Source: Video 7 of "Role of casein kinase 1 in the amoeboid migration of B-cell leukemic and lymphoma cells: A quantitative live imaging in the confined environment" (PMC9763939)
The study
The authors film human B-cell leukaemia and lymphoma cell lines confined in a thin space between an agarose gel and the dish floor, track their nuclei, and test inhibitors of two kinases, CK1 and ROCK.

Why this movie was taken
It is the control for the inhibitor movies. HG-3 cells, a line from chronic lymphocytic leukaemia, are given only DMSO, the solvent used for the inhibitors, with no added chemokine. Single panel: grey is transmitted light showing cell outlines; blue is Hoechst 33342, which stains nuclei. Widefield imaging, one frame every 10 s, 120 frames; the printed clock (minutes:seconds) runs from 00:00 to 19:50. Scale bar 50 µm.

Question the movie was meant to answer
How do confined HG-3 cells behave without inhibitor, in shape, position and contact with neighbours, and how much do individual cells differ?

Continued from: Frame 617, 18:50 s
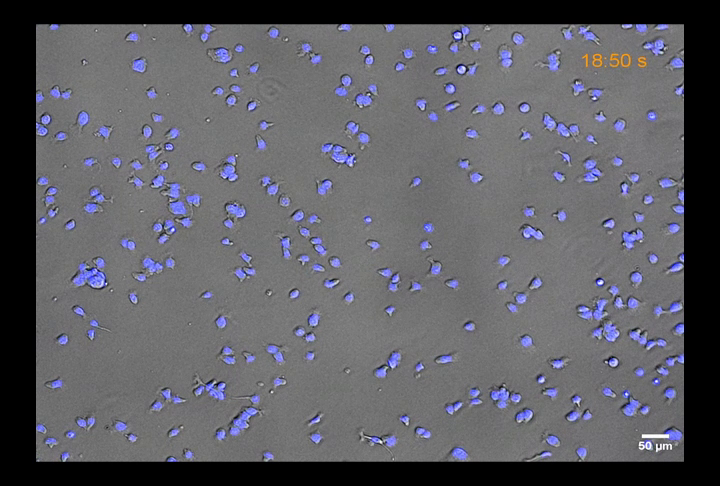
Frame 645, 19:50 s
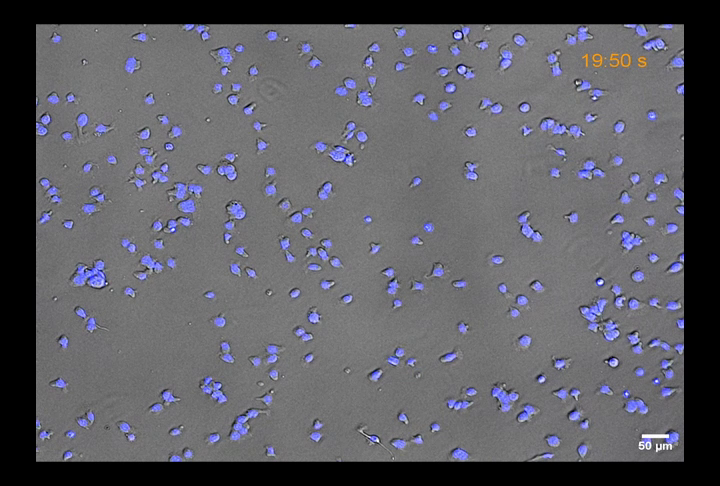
The HG-3 cells end the movie as they began, crawling, joining and letting go individually. The upper of the two ruffled clumps has pulled in its long processes and become compact. The bridging cell has crawled on by about 25 µm, clear of both clumps, and its broken tether has shrunk from about 40 µm to a stub near 10 µm, so the remnant is probably being absorbed by cortical contraction. Near the lower edge, a cell is left stretched between thin processes at both ends as its neighbour moves off, suggesting anchorage at two points rather than a single rear.

Elsewhere a round cell lengthens its thin process to roughly 30 µm while its nucleus barely shifts. New contacts form too: two cells converge into a close pair within the minute, and another docks on a pair to make a short chain.

The largest clump stays fixed, with its visiting cell now against its edge. The control baseline is thus spontaneous, undirected motility with brief contacts and wide cell-to-cell variation; it cannot by itself show what ROCK or CK1 contributes.

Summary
Confined HG-3 cells crawl spontaneously, each in its own direction, and repeatedly make and break contacts. Actin-driven front extension and myosin II contraction at the rear probably power this, but neither was imaged. At 00:00 round, polarised and tailed cells already coexist, singly and in clusters. By 01:20 the faster cells have carried their nuclei about one cell diameter, while others barely move, and this pace holds to the end.

Rear release is uneven. One long-tailed cell loses its process by 02:00. The spindle-shaped pair draws apart from the start, from about 27 µm at 00:00 to 75 µm at 08:30, parts by 09:40, and its remnant shrinks to a short spike by 10:50. The central pair's link stretches by 15:30 and breaks soon afterwards with little body movement, so process withdrawal and travel can be uncoupled. Other processes hardly retract: the strand that broke free near 04:00 trails behind one cell until that cell leaves the field after 12:00.

Groups form and dissolve within minutes: a curved chain assembles by 12:00 and splits by 15:30. The largest clump stays in place throughout, although a cell leaves its edge by 10:00 and rejoins it by about 13:00. At 19:50 the population is still mixed, with no evident shared direction.

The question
The movie answers it partly. HG-3 cells without inhibitor change shape within tens of seconds, crawl without an obvious common direction, and meet, dock and leave neighbours (01:20, 05:00, 08:30, 15:30). Individuals differ widely: nuclei move a median of about 8 µm in 70 s and the fastest fifth more than 15 µm. Of roughly 100 nuclei followed almost throughout, about a fifth stay within 15 µm of their start and a quarter end more than 100 µm away. The same cell can also change course: one leaves a Hoechst-bright body by 09:40 and is back by 12:00.

Persistence and contact lifetimes still need careful tracking, and crowded nuclei make identities uncertain: one apparent spiky cell at 07:20 is two overlapping cells. Without untreated or inhibitor-treated cells here, neither DMSO's effect nor the roles of ROCK and CK1 can be judged.

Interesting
First, thin processes differ greatly in lifetime. Some vanish within tens of seconds (02:00, 03:20), while the freed strand, one creeping cell's tail and the thread of a nearly stationary cell last eight minutes or more, even as other cells crawl over or along them. They could be membrane tethers, adhesive rears or late cytokinetic bridges. The difference is clear and its cause is not. Membrane, actin and midbody labels would separate these, and laser cutting would show whether they carry tension.

Second, some single cells and the largest clump hold position among crawling neighbours (00:00–19:50). They could be dying, unpolarised, strongly adherent or more tightly confined. Their immobility is clear and its cause is open. A viability dye, actin and myosin reporters, adhesion blocking and varied gel height would test this.

Third, living cells crawl onto or touch Hoechst-bright bodies and later leave them behind; one cell leaves, returns and stays for minutes (07:20–12:00, 14:20–17:40). This suggests little engulfment of what are probably dying cells. I am fairly sure no clear uptake occurred at the body followed, but less sure the bodies are apoptotic. Annexin V with a membrane-impermeant DNA dye, a pH-sensitive uptake label and longer imaging would test both points.

